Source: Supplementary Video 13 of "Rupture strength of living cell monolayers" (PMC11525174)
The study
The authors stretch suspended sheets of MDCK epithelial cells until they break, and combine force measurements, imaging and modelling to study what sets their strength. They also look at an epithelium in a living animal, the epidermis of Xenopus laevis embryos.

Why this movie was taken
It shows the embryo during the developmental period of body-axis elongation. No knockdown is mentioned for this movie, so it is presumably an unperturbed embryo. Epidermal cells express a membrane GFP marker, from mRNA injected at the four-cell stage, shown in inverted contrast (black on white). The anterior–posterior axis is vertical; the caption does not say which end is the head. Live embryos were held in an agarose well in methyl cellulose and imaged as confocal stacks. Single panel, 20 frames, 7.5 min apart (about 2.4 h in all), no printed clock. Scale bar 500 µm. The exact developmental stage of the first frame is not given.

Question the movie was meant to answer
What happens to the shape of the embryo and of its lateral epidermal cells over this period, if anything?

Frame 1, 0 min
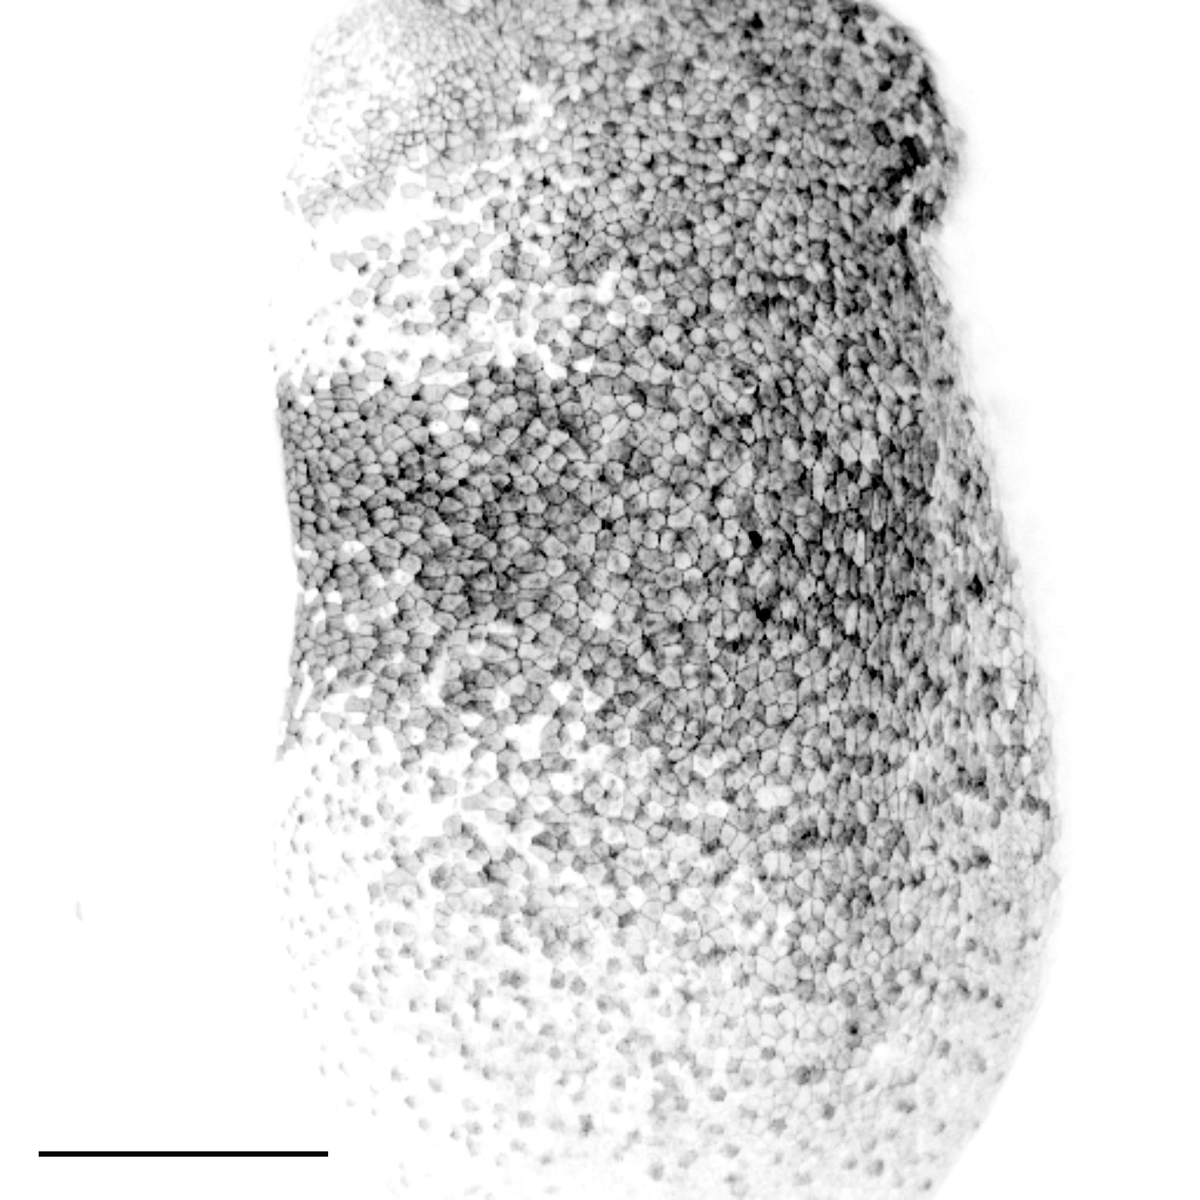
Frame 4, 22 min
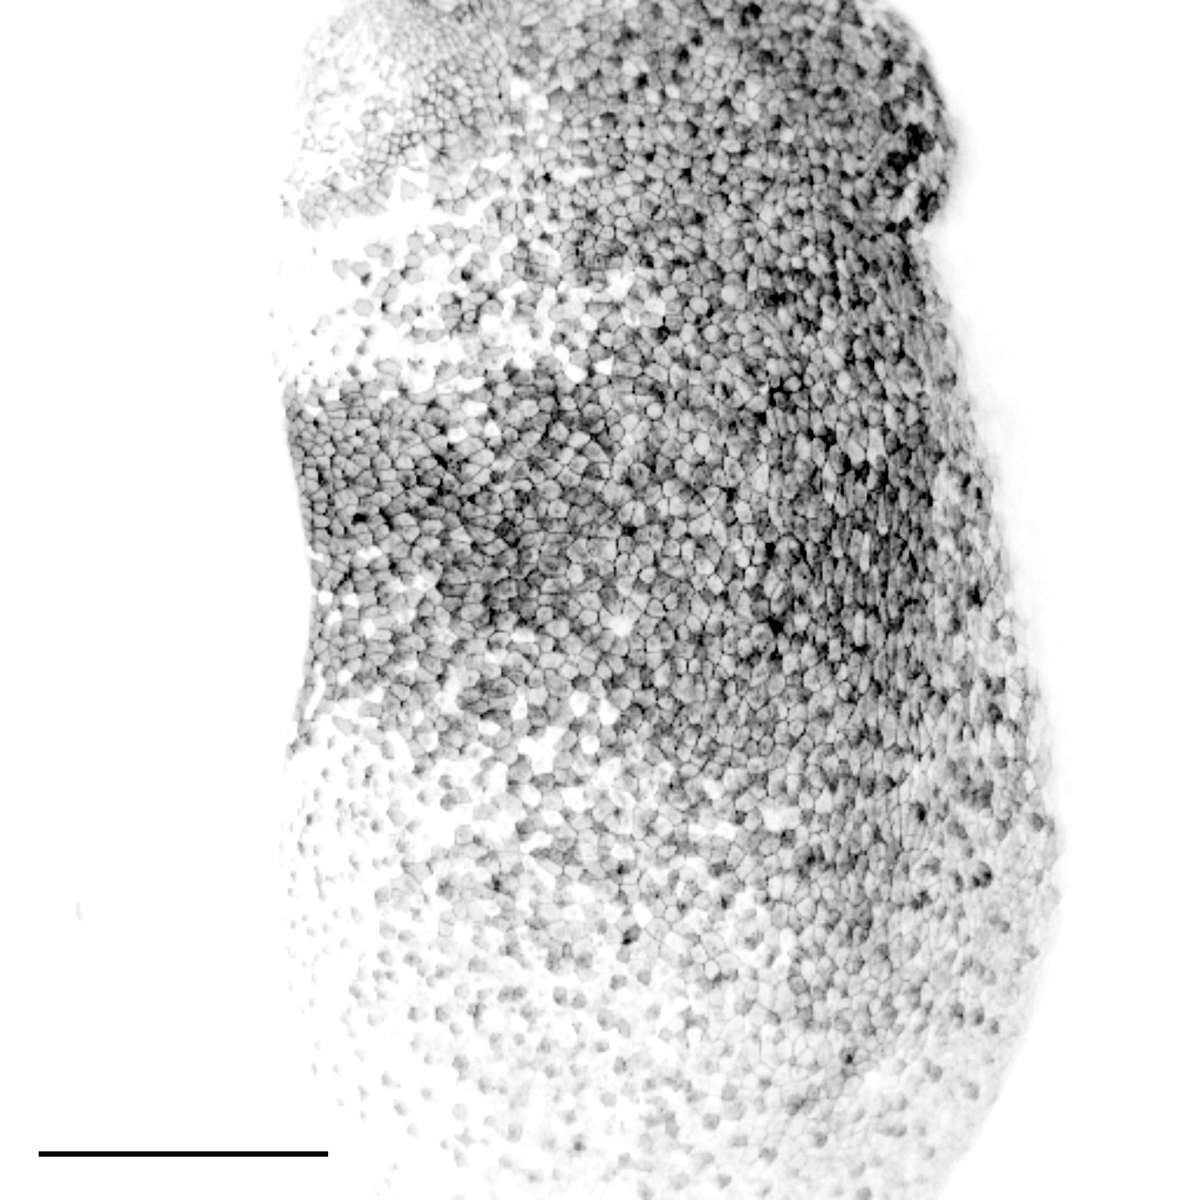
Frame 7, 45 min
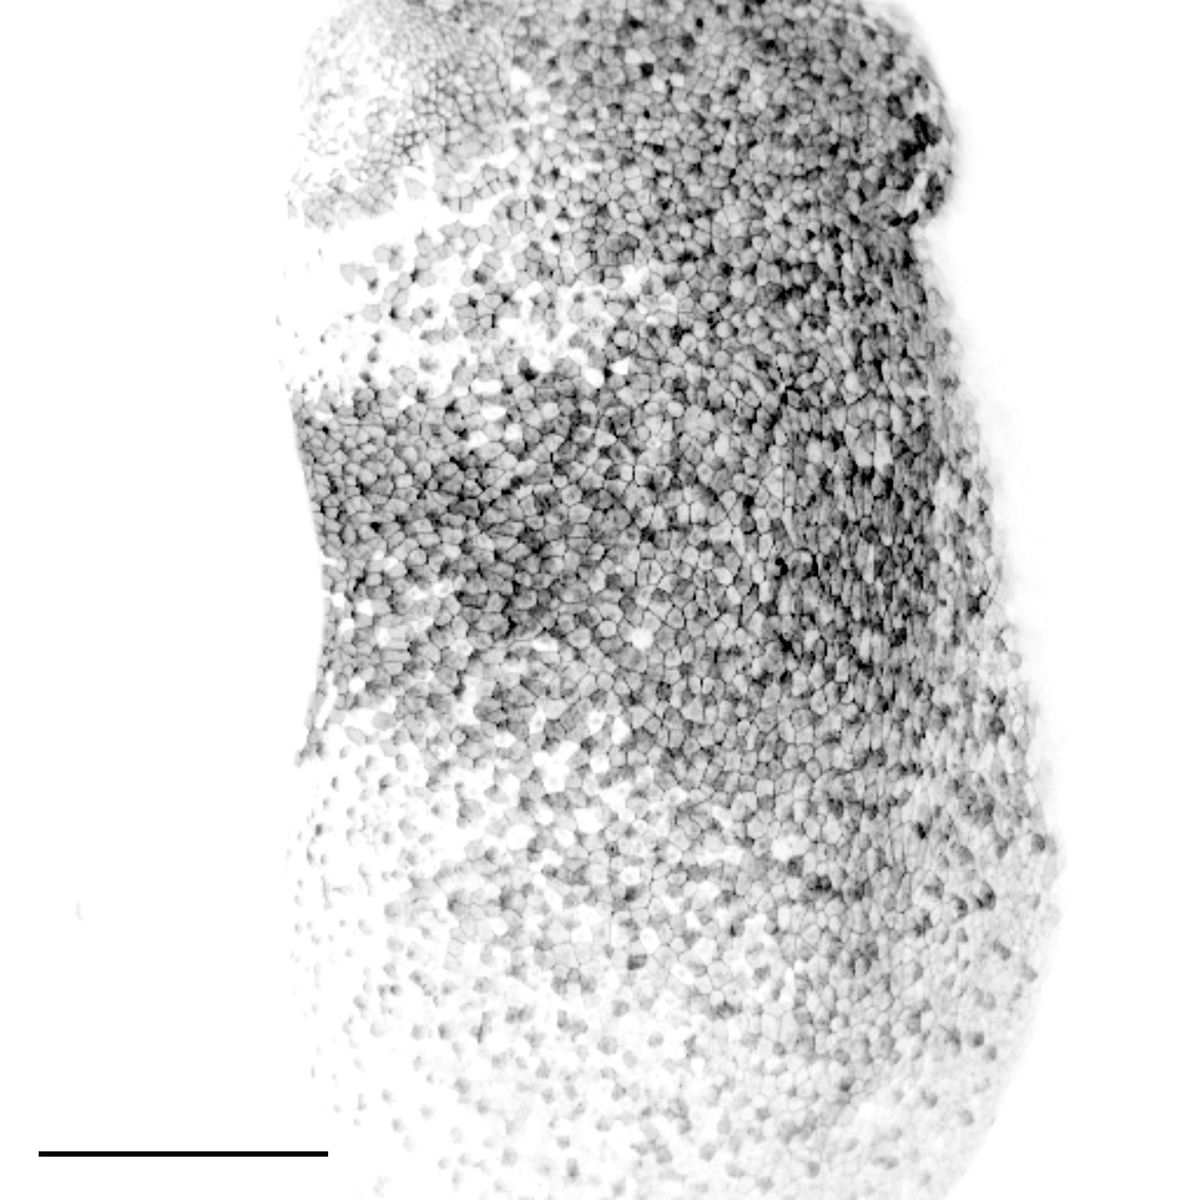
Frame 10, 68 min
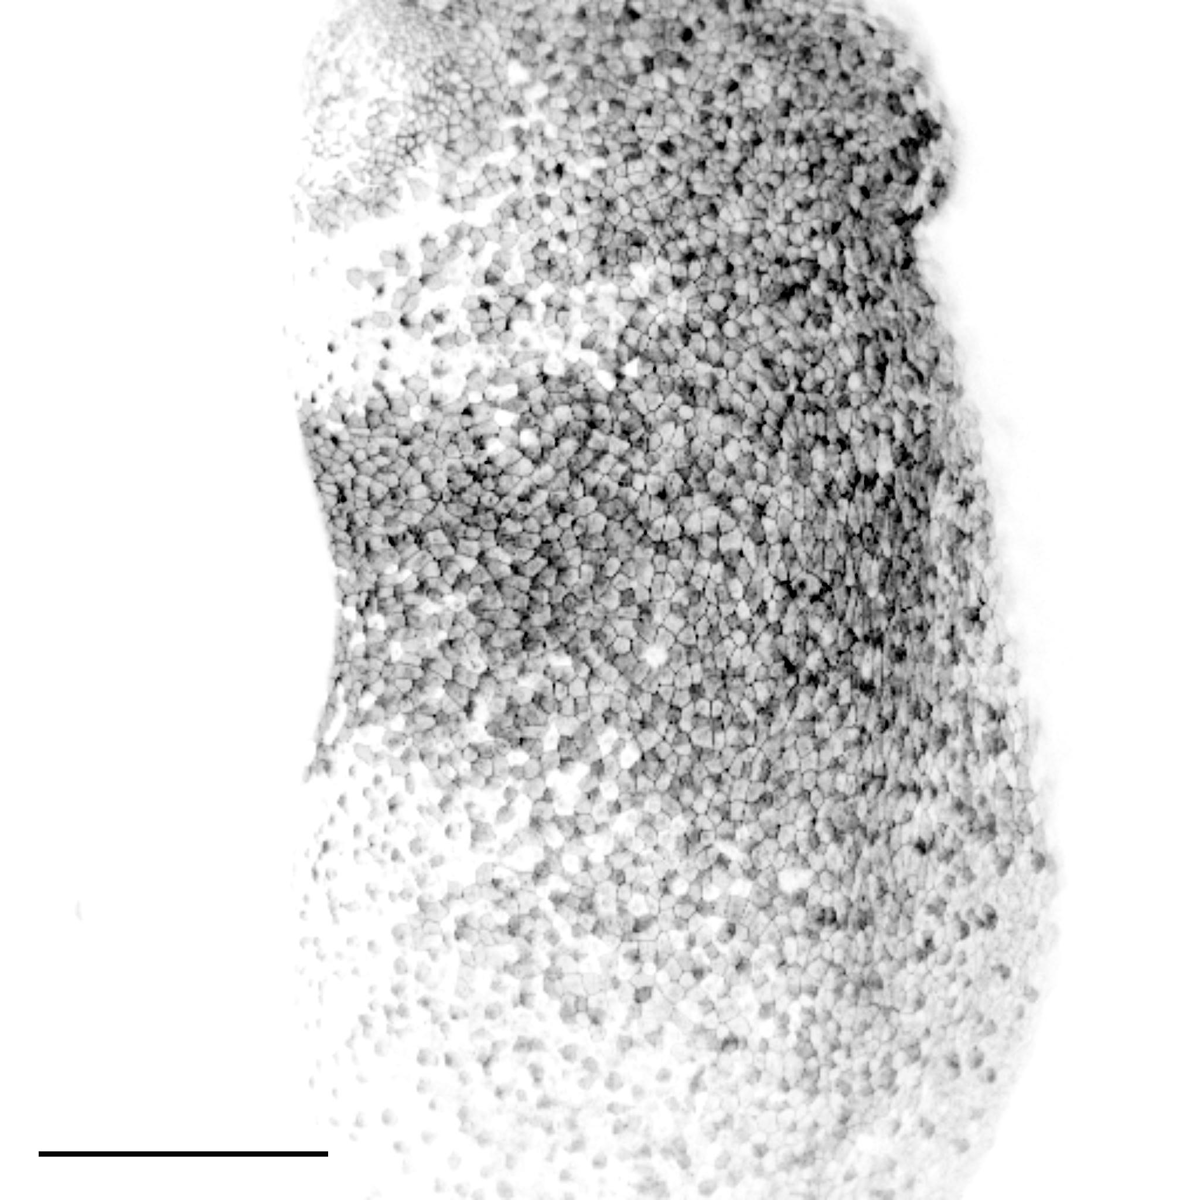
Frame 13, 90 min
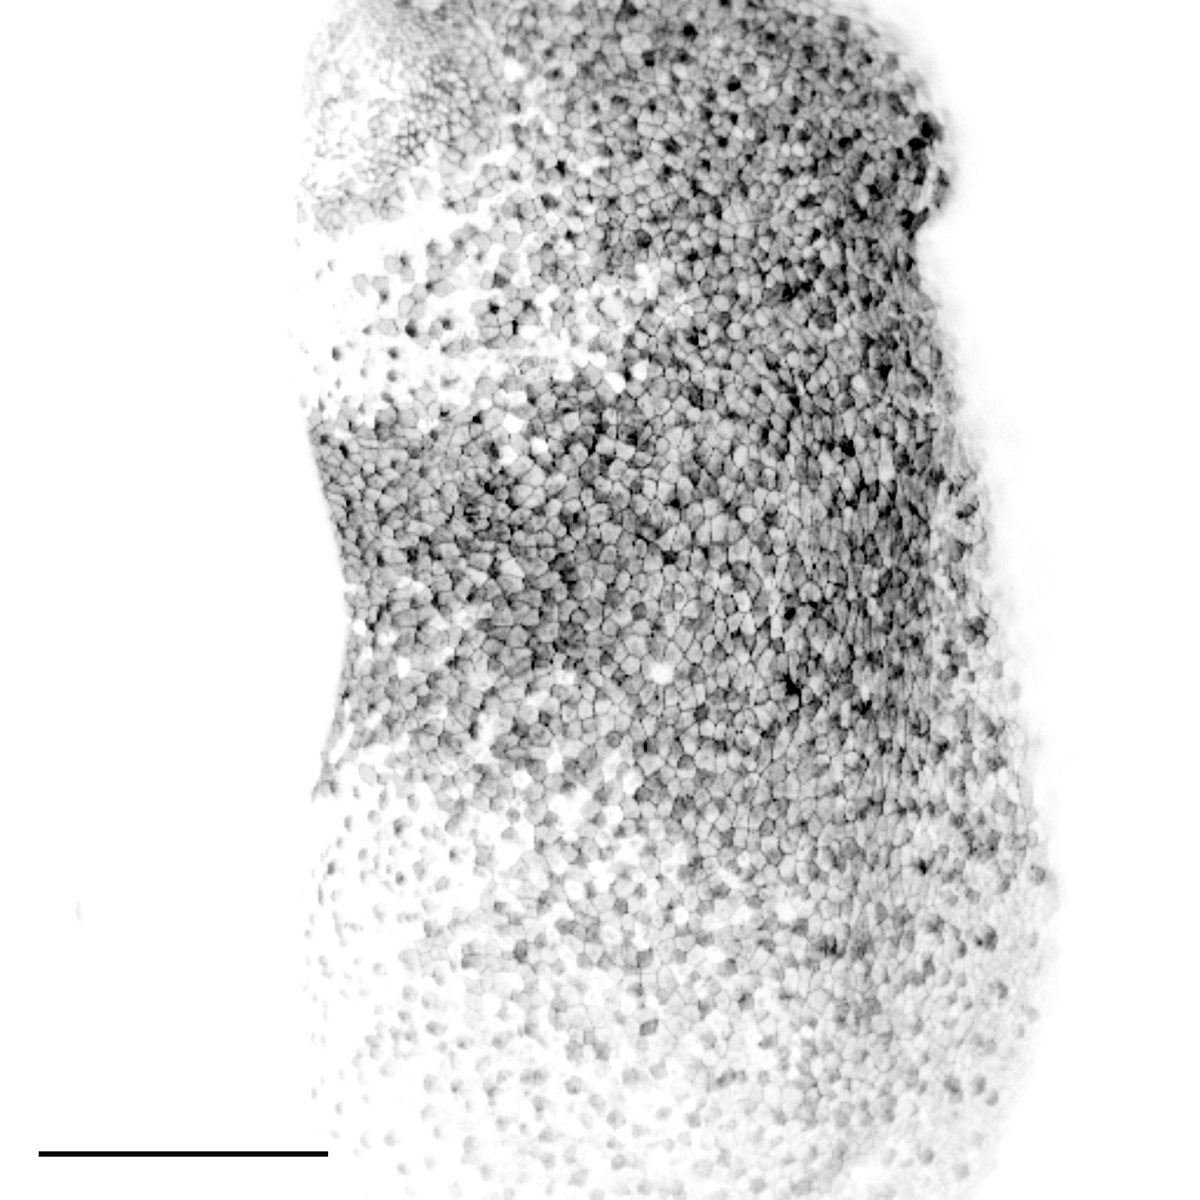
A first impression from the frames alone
Visible skin area appears to grow: lengthening exceeds narrowing, and emerging cells could supply part of the difference. From the notes' tracking, the mid-flank lengthens by about a third while the mid-trunk narrows by about 14%, so projected area there rises by very roughly 10–15%; near the belly edge (about 20% lengthening) the two almost cancel. Inference: the epidermis is not simply undergoing area-conserving convergent extension. It is either spreading and thinning, gaining surface from emerging deep cells and divisions, or being drawn round from the hidden side. Emerging faces that gain a few hundred square micrometres each among roughly 30 µm cells could contribute noticeably, depending on how many there are. That would make intercalation a way of letting out the sheet during elongation, rather than only a way of placing ciliated cells.

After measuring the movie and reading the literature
Frog embryo flank skin gains area while elongating
In two of two normal frog embryos filmed, flank skin gained about 13-17% in visible area while the body lengthened over roughly 2.4 hours; whether the extra area comes mainly from dividing, spreading or newly surfacing cells is not settled.

Three tests that would settle the source of the area could not be run here: depth-corrected areas, a separate count of divisions and emergences, and an intercalation block.

The first reader noticed that flank skin lengthens more than it narrows. That holds. Following 1,192 patches, the mid-flank lengthens x1.30, narrows to x0.91 and gains 19% projected area, rising steadily over 142 min. A fixed material polygon gains 17%, and towards the belly end the two changes nearly cancel, as the reader said. Synthetic movies were recovered to about 0.001 in area. A second control field, in Video 14, gains 13% (10-16%), so 2 of 2 control fields agree.

Perspective is the main alternative. The limbs are inflated by up to 45%, and the gain is highest towards the left edge, not where the skin stretches most: one right-hand block lengthens x1.53 but gains only 10%. A body-of-revolution correction leaves 16-17%, but it is a model. I put projection as main cause at 0.2.

Where does the area come from? Faces per patch rise by 10-26% depending on the geometry compared, while mean face area falls 3-8%. The gain is thus matched by number, not size. Only 35 of 414 faces could be followed throughout; they grew 13-17% at the median and 11-13% summed, less than the tissue, and are a selected group. Small faces carry 0-31% of the gain, not a strict bound. A surface division and a few emerging faces are visible by eye. Inference only: a published rate in stretched Xenopus explants, 6.5% per hour, would supply about 15% more faces. Division and spreading of surface cells as the larger source is my preferred reading at 0.5; emergence as the main source stays possible at 0.25.

The knockdown contrast is weaker than it looks. The mild panel gains no area (x1.01) although it lengthens x1.25, but the crack panel, before opening, gained 4% at length x1.12, as control did at x1.11. One of two panels fits.

Followed faces lengthened from about 1.0 to 1.2 height/width while the tissue ratio changed by about 1.4, so some stretch is absorbed by rearrangement or division.

The source paper plots AP cell strain and aspect ratio, not area. The nearest known paper, PMC8270640, links elongation to larger epidermal cells. New here is only the live area balance in two control fields: a real observation, a new case of a known kind, its cellular source open.

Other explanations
1. Emerging deep cells supply most of the gain (let-out idea): 0.25. For: emergences seen; face number rises and mean face area falls. Against: small faces carry 0-31% of the gain; in the mild knockdown the face count in a fixed window rose 140 to 166 with no area gain, though that count is noisy and the window is not material.
2. Projection (rotation into view, or an AP tilt flattening) as main cause: 0.2. For: limbs reach 1.2-1.45; gain is highest towards the left edge, not where stretch is highest; left edge moves inward. Against: centre 1.16, unchanged by the correction; second control field agrees. The correction assumes a round section.
3. Tissue drawn in from the hidden side: cannot add area to a tracked patch except through rival 2.
4. Tracking or display artefact: about 0.03 (synthetic test; smooth rise).
5. Thinning of outer cells at constant volume: compatible with the best explanation; not seen.

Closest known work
PMC8270640 (opened), nearest: elongation is argued to pull epidermal apical area up; poorly elongating beta-catenin morphants have smaller non-multiciliated (319 vs 428 µm2) and multiciliated cells (106 vs 267 µm2). Same: elongation with larger epidermal surface. Left as new: a live, tracked tissue-area balance on the flank with face counts, in 2 control fields; and here mean face size does not rise.
PMC6381790 (opened): imposed stretch of Xenopus explant gives 6% apical area and double the division rate. Differs: explant, imposed stretch.
PMC4865533 (abstract opening only): radial intercalation thins and spreads tissue in epiboly. Differs: gastrula.
PMC5364273 (abstract opening only): surface-cell expansion in zebrafish doming. Differs: species and stage.

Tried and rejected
First cell-linking run returned no output; rerun smaller.
Step-by-step area ratios of linked faces: 1.07-1.16 in main, 1.11-1.21 in Video 14 control, but 1.2-1.3 for the mild knockdown whose tissue area is 1.01; biased, not used.
Raw face counts: a warp control changes them by about -1 to +5%, and the rise depends on the geometry used.
Absolute areas between movies: median faces 760-1040 µm2 in Video 13, about 165-186 µm2 in Video 14 control by the printed bars; a bar, stage or region differs. Ratios are unaffected.
Keratin dependence as a headline: dropped, because the crack panel does not fit.

